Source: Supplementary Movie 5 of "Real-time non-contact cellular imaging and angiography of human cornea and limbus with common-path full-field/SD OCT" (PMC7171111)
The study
The authors build a label-free microscope joining two kinds of optical coherence tomography. SD-OCT gives cross-sections that track axial eye position; FFOCT gives en face camera images of one thin corneal layer. A motor shifts the FFOCT reference arm to compensate for axial movement (defocus correction).

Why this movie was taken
It is a bench test of the correction, switched on, using a dissected, paraformaldehyde-fixed macaque cornea (somewhat swollen, with visible stromal striae) on a motorised stage. The stage imitates axial movements measured in a living human eye: left half, 0.34 Hz and 33 µm amplitude (breathing); right half, 1.1 Hz and 13 µm (heartbeat). Each half shows SD-OCT (narrow panel, bright lines are reflections), FFOCT (square panel, grey level is signal amplitude, no stain), and plots against time in seconds: measured (red) and target (green) reference position, and absolute error (yellow), in µm. Plots run to about 12.4 s. Scale bars 400 µm, as in the matching figure.

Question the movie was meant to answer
How does the reference arm position compare with its target during each motion, and what happens to the en face image?

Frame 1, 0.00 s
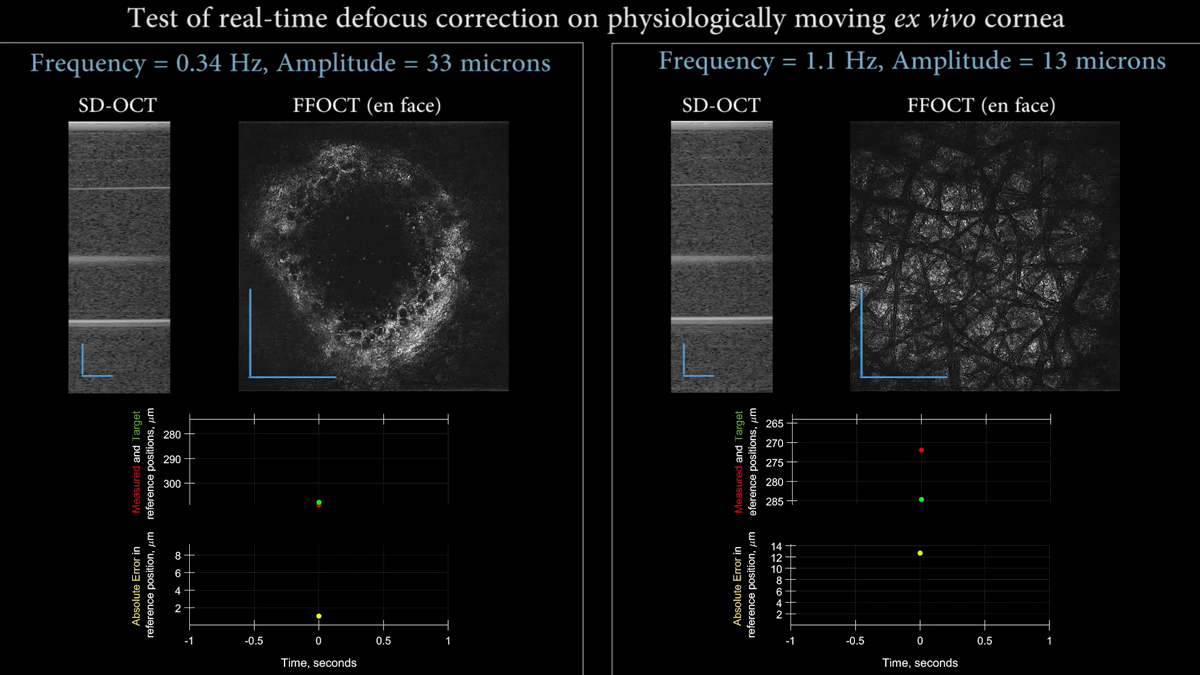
The specimen is a fixed macaque cornea, so nothing in it can move itself and the stage supplies all the motion. In life, an epithelium covers a thick stroma of stacked collagen lamellae with scattered keratocytes, and an endothelium behind pumps water out to keep the stroma thin and transparent. Death and fixation end that pumping, which probably explains the swelling. Breathing and heartbeat shift a living eye axially by tens of micrometres, changing how much tissue light crosses before the focal plane. The reference arm must therefore move to keep the coherence gate on that plane. The test asks whether it follows a slow, large motion and a faster, small one.

At the start, the breathing half is nearly matched: measured and target positions lie near 308 µm, about 1 µm apart. The flat optical section apparently cuts the curved cornea as a bright ring roughly 1 mm across, around a dark centre with scattered bright points. Which layer forms the ring is uncertain from this frame. In the heartbeat half, the arm sits near 272 µm against a target near 285, an error of almost 13 µm; one frame cannot tell a start-up offset from the arm's ordinary lag. Stroma is still visible there, its bright patches divided by crossing dark striae.

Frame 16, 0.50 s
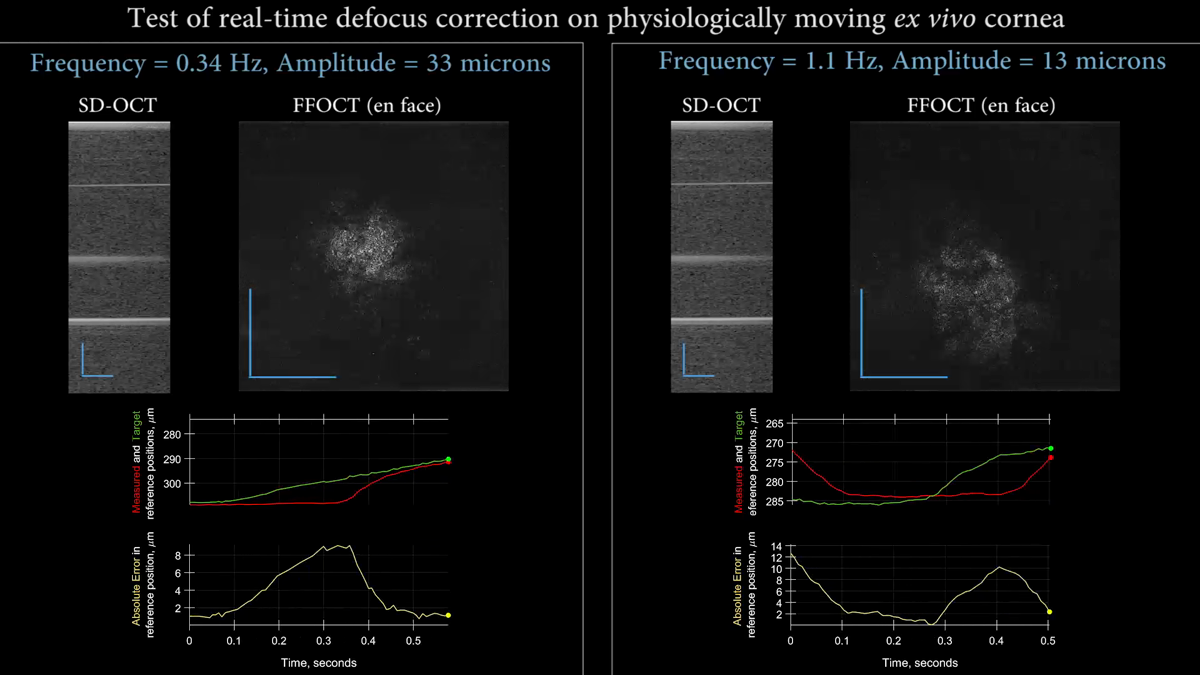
Fixed tissue does not remodel in half a second. The changing views therefore come from the stage and arm carrying the section through different corneal depths. In the breathing half, the ring brightens without changing size, then collapses to a dim central patch about 0.35 mm wide. In the heartbeat half, striated stroma fades, a bright patch of another layer appears amid it, and that patch fills out around dark rounded profiles, possibly cells or vacuoles, before shrinking and dimming. A curved layer boundary crossing a flat section would produce both sequences, but which boundary it is remains uncertain.

The arm follows in delayed steps. In the breathing half it holds near 309 µm while the target departs; error reaches 9 µm, then falls to about 1. In the heartbeat half the initial mismatch closes, then the target turns and error climbs to 10 µm while the arm waits near 283, before falling to about 2. The patch with dark profiles appears during that wait.

Both corneas now show only a dim central patch despite small errors. Reaching the target need not restore the earlier view, since stage and arm have both moved the section to another depth; interference washout during motion, or images lagging the plots, could add to the dimming.

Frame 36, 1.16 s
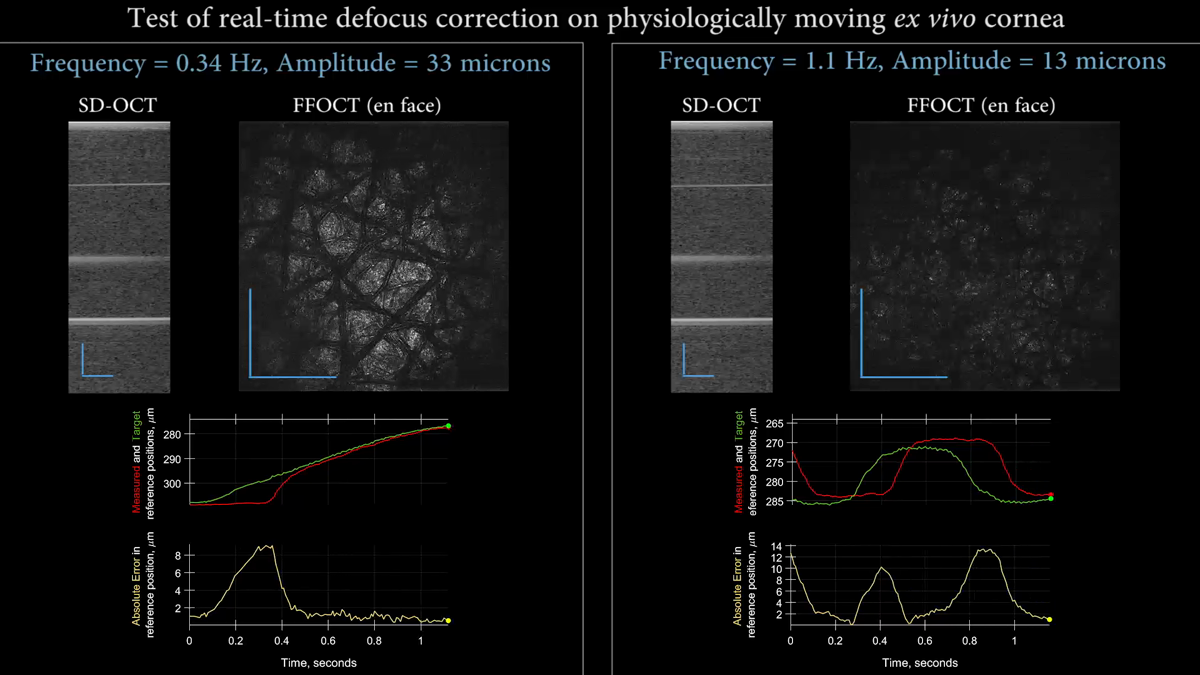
The breathing half now recovers swollen stroma and keeps it in view. After a dim, nearly blank interval, a mosaic of fibrillar patches roughly 100-200 µm across appears between dark striae, and the same patches persist as brightness changes. The patches are probably bundled collagen lamellae. In other corneas, macaque included, such striae are places where continuous lamellae undulate and tilt light away from the detector; they exist at normal hydration and become more visible as the stroma swells (PMC5648881). The arm follows the target smoothly from about 290 to 277 µm, with error falling from near 1 to about 0.5 µm.

The heartbeat half reverses before the arm can respond. The arm settles near 269 µm while the target returns toward 285, driving error to about 13 µm, then it catches up to within 1 µm, roughly 0.17 s late. Striated stroma looks sharp while the arm waits and error grows, goes nearly blank around the arm's fast move, and returns only faintly once error closes. Small error alone does not guarantee a bright section; motion washout, a different stromal depth or image-plot delay could explain this.

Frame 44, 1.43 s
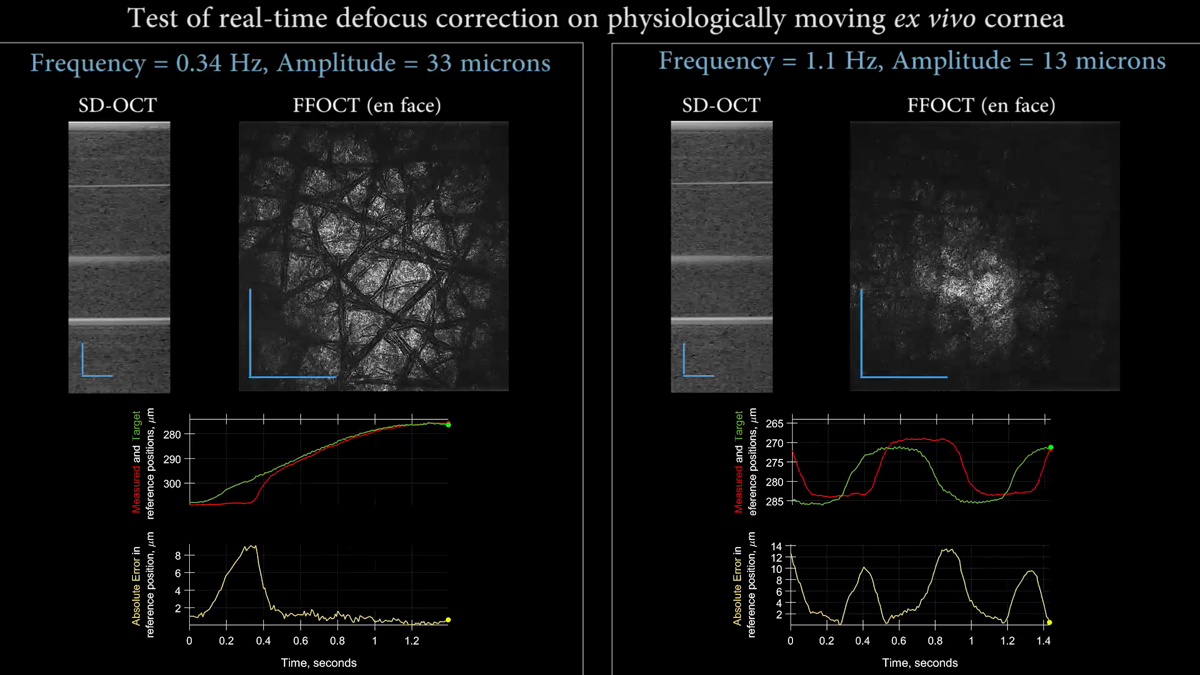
The swollen stroma in the breathing half stays at the imaged depth because the stage is near its turning point and the arm can stay with it. The same lamellar patches and striae brighten as both positions level off near 276 µm, with error at or below about 0.5 µm. This fits less interference washout as motion slows.

The heartbeat half repeats its earlier sequence about one cycle later. A bright layer appears within stroma, spreads to expose dark rounded profiles, then gives way to a dim central patch. In fixed tissue, this recurrence strongly suggests the section revisiting the same curved boundary. The profiles are roughly 20-40 µm across. Human endothelial cells average about 370 µm², or some 22 µm (PMC7187506), so most profiles look larger than a cell, and merged vacuoles, swollen cells or swelling gaps are plausible. The arm waits near 283 µm while the target moves to about 272; error nears 10 µm, then falls below 1. Image panels refresh only about every 0.1 s, so brightness cannot be matched precisely to error.

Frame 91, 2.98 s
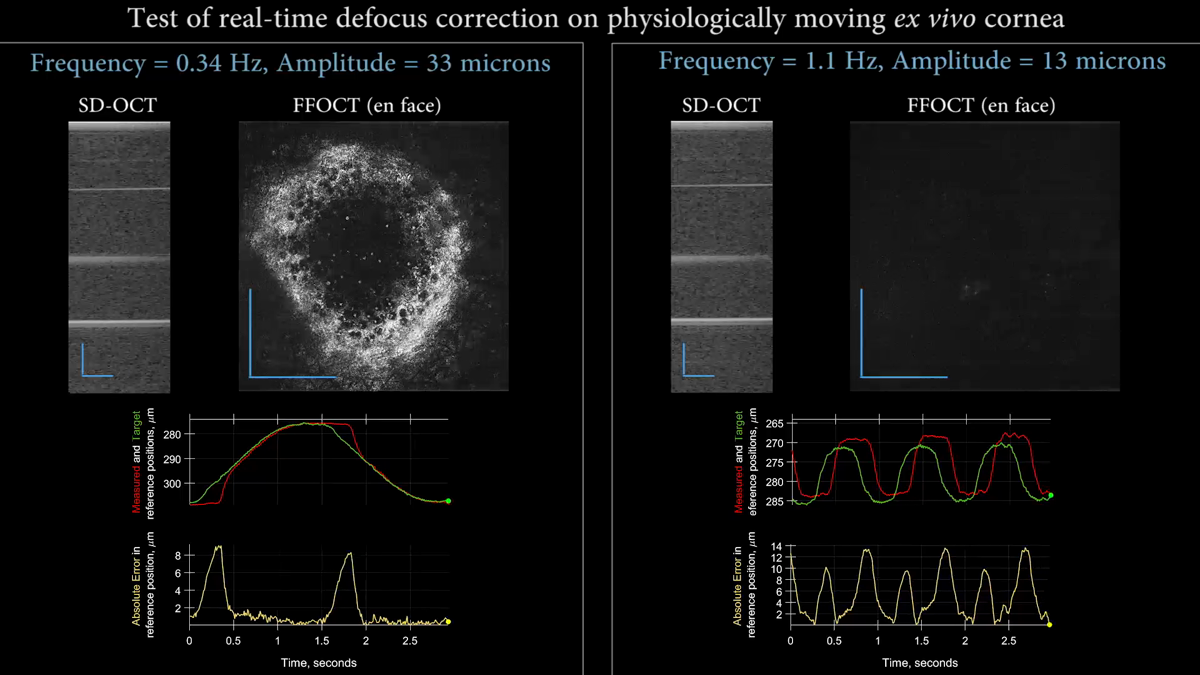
Over one breathing cycle, the fixed cornea passes through the imaged plane and returns to its starting depth. Stroma dims, a central patch appears, and the patch opens into the same vacuolated ring seen at 0 s. Stroma and its striae lie outside the ring, so the dark centre is probably beyond the tissue. This ordering fits the concave posterior surface, near Descemet's membrane and endothelium. The same study's steady scan through a fixed cornea supports that: after all the stroma, a similar vacuolated patch opens into a ring that widens until no tissue remains.

The arm misses the reversal, holding near 276 µm until error reaches about 8.5 µm, then follows to 307 µm within about 0.5 µm. Tissue depth changes despite that match: correction aligns coherence gate and focus but does not hold one layer. The ring brightens as motion slows, supporting washout, yet stroma stayed bright at 7 µm error.

The heartbeat arm still lags, with alternating error peaks near 10 and 13 µm. Stroma and boundary tissue recur intermittently, and the section is now nearly blank despite error below 1 µm.

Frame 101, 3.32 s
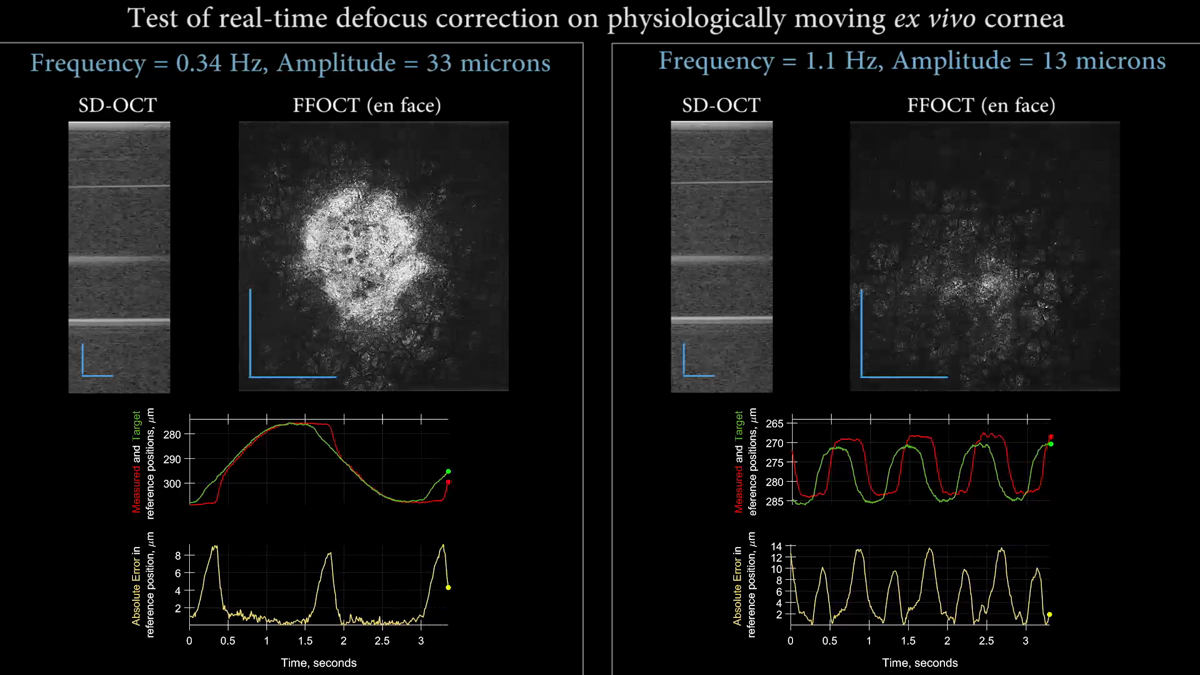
The section travels back from the cornea's probable posterior surface toward stroma, carried by the stage. In the breathing half, the vacuolated ring contracts from about 1 mm to a nearly filled patch roughly 0.6 mm wide, its dark centre closes, and striated stroma emerges around it. This supports the concave-surface reading: a flat section moving anteriorly should leave the space behind the dome as a shrinking circle. The dark profiles crowd the ring's inner side and a scattering remains near the middle of the patch, so they probably occupy the rearmost tissue, perhaps damaged endothelium or adjacent swelling gaps.

The heartbeat half passes from blank to a bright, vacuolated patch, then to dim stroma.

Both arms miss the reversal again. The breathing arm waits near 307 µm until error reaches 9 µm, then closes to about 4; the heartbeat arm waits near 283 µm through nearly 10 µm, then overshoots by about 2. Boundary tissue stays bright during both delays, so these errors do not abolish signal.

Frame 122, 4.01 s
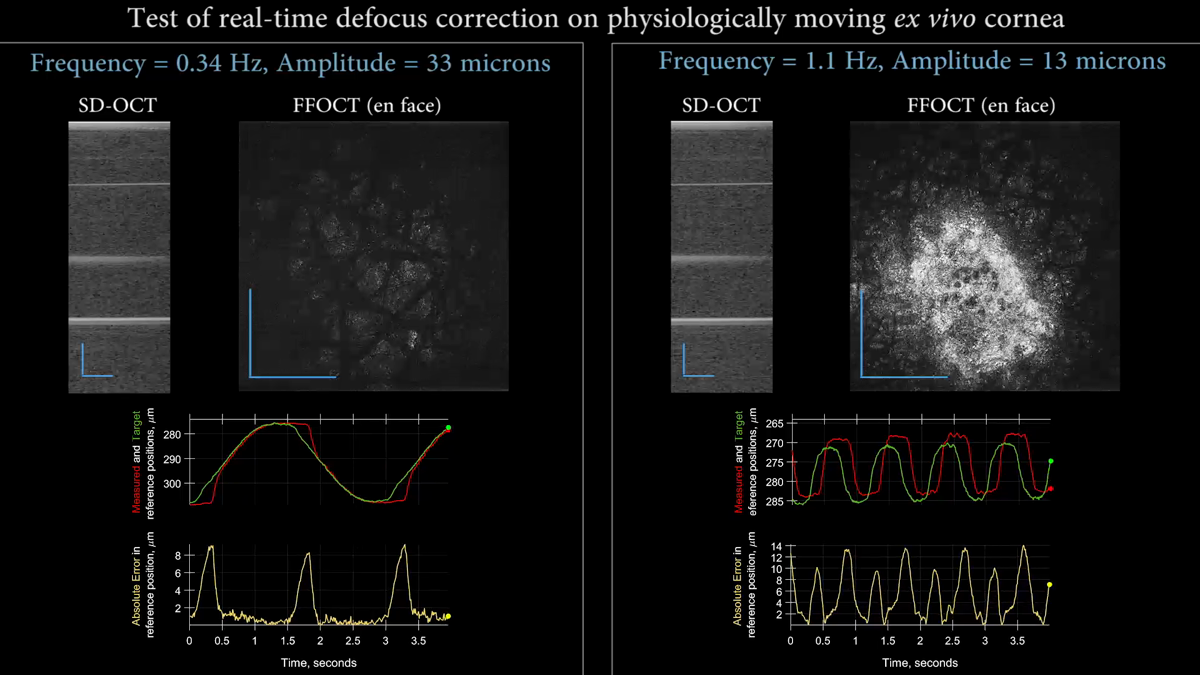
The swollen cornea in the breathing half has been carried forward from its probable posterior surface into stroma. The vacuolated patch shrinks to a diffuse speckled centre and vanishes, leaving striated collagen patches across the field, as a retreating concave boundary should. The arm closes its error to about 1 µm and follows the target to about 278 µm, yet the same stroma dims as the turning point approaches. This weakens my suggestion that slowing alone brightens tissue. FFOCT usually subtracts successive camera frames, so chance sub-wavelength phase shifts between them could probably also dim well-matched tissue.

The heartbeat cornea is nearly blank at about 3 µm error, while sharp stroma appears as the waiting arm's error passes 10 µm and remains, dimmer, near the 14 µm peak. The arm then catches up, and a faint central spot opens into a bright vacuolated patch roughly 0.7 mm wide. Its dark profiles cluster centrally, again suggesting they occupy the rearmost tissue. The target has already reversed: the arm is near 282 µm, about 7 µm behind.

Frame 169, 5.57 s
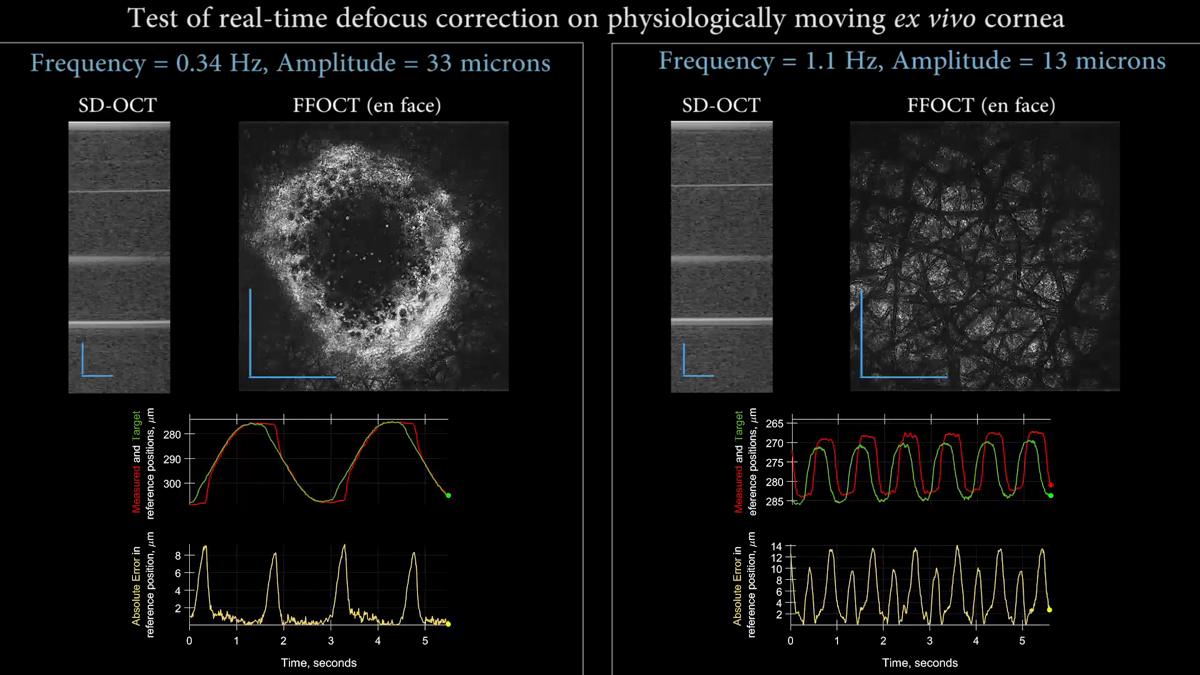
The breathing half's fixed cornea repeats its depth sequence, supporting passive stage-driven travel. Striated stroma brightens near the turning point but twice goes blank for about 0.1 s, once with error below 1 µm at rest and once as the waiting arm's error reaches 8, returning to the same patches in between. Fixed collagen cannot do that, so the interference signal drops out, probably by chance phase in the first case. Stroma then gives way to a central patch about 0.5 mm wide that opens into a vacuolated ring about 1 mm across with a dark centre. This growth over roughly 10 µm of arm travel is plausible for a section descending through the concave posterior surface, whose radius is several millimetres. Vacuoles still line the inner edge, in the rearmost tissue.

The breathing arm holds near 276 µm until error exceeds 8 µm, then follows to about 305 µm within 0.5 µm. The heartbeat arm waits through similar or larger errors for less time, suggesting motor backlash, a lost distance at reversal, more than a fixed delay.

The heartbeat cornea alternates between posterior tissue and stroma. It is nearly blank at errors near 13 and 8 µm, yet stroma is sharp at about 3. With sharp views earlier above 10 µm, error alone still does not predict brightness.

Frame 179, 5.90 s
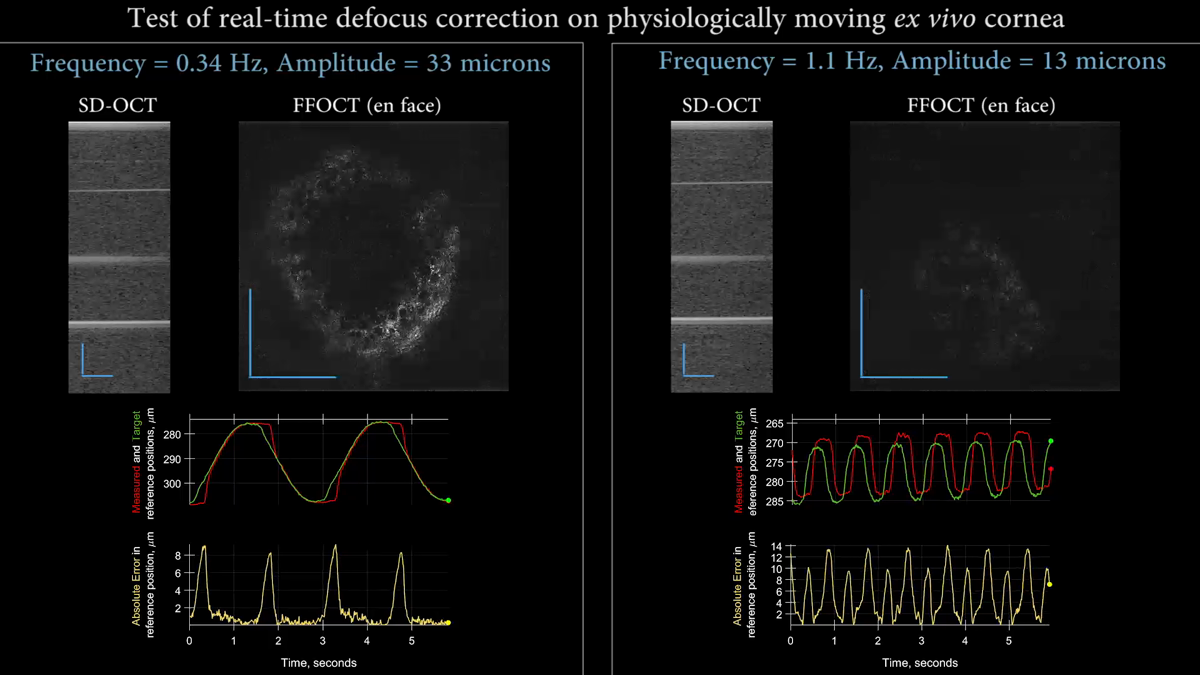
The fixed cornea's posterior tissue stays in the breathing section but almost loses its signal: the vacuolated ring remains about 0.9 to 1 mm across, then dims sharply as the stage nears its turning point. With the arm at about 307 µm and error below 0.5 µm, neither depth nor mismatch accounts for this well. Chance phase between subtracted camera frames becomes more likely than fast-motion washout.

The heartbeat cornea loses its sharp stroma while error is only about 1 µm. The target then reverses and the arm waits near 282 µm; error climbs past 7 µm as granular boundary tissue brightens at the centre, with faint stroma around it. Error peaks near 10 µm, and as the arm starts moving only a dim arc around a darker centre remains.

The two halves agree once the arm is considered as well as the target. The section's depth depends on both stage and arm, and in each half posterior tissue appears while the arm sits at the high end of its travel, about 307 µm in breathing and 282 in heartbeat. The heartbeat target has already left, but the arm has not, and images that trail the plots by a fraction of a second would add to the apparent mismatch.

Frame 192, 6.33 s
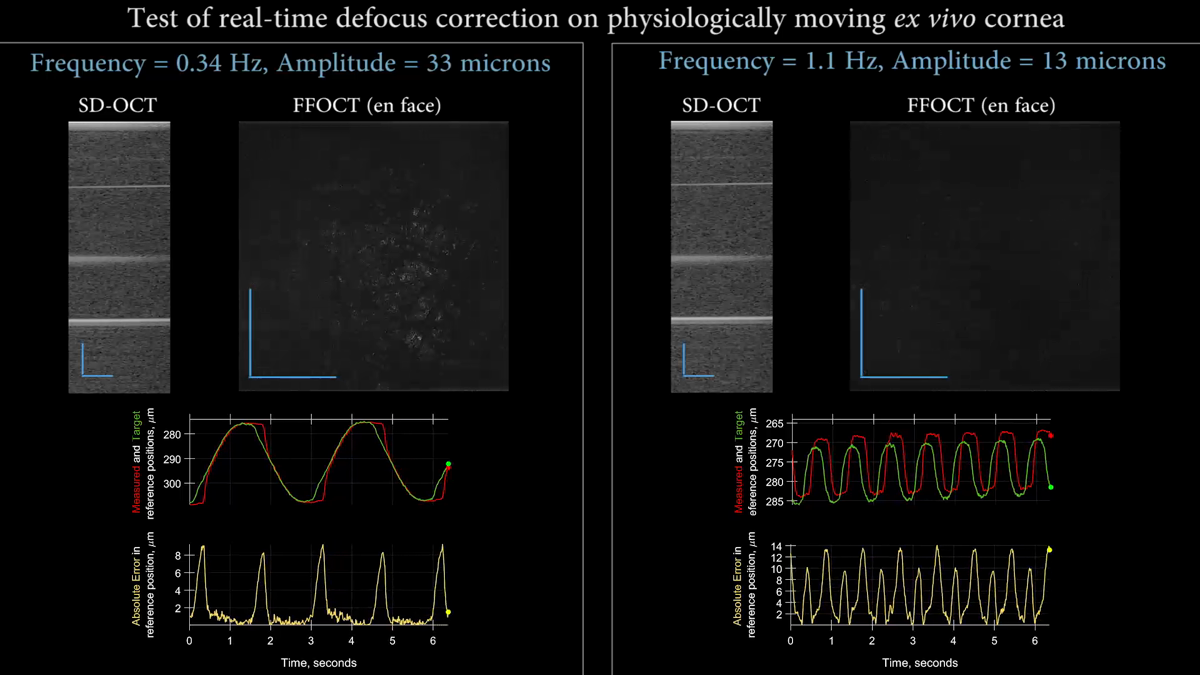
In the breathing half, the stage carries the fixed cornea back through its probable posterior surface. The vacuolated ring narrows from about 0.9 to 0.75 mm and brightens while the arm is still near 307 µm, so incoming tissue, not arm travel, starts the contraction. It then closes into a patch about 0.65 mm wide and fades to faint speckle. Dark profiles fill this patch, lying across the rearmost layer, still fitting vacuoles or swelling gaps.

Error reaches about 9 µm while the ring is bright, then falls to about 1.5 as signal fades. Catching up again fails to secure a clear view, probably through depth change or chance phase.

In the heartbeat half, the arc refills into a granular patch as the arm drops to about 268 µm, then gives way to faint speckle. Contraction as the arm moves to lower positions matches the breathing half, as expected if lower positions place the section further forward in the cornea. The section then goes blank as the target reverses to about 281 µm, leaving a 13 µm error.

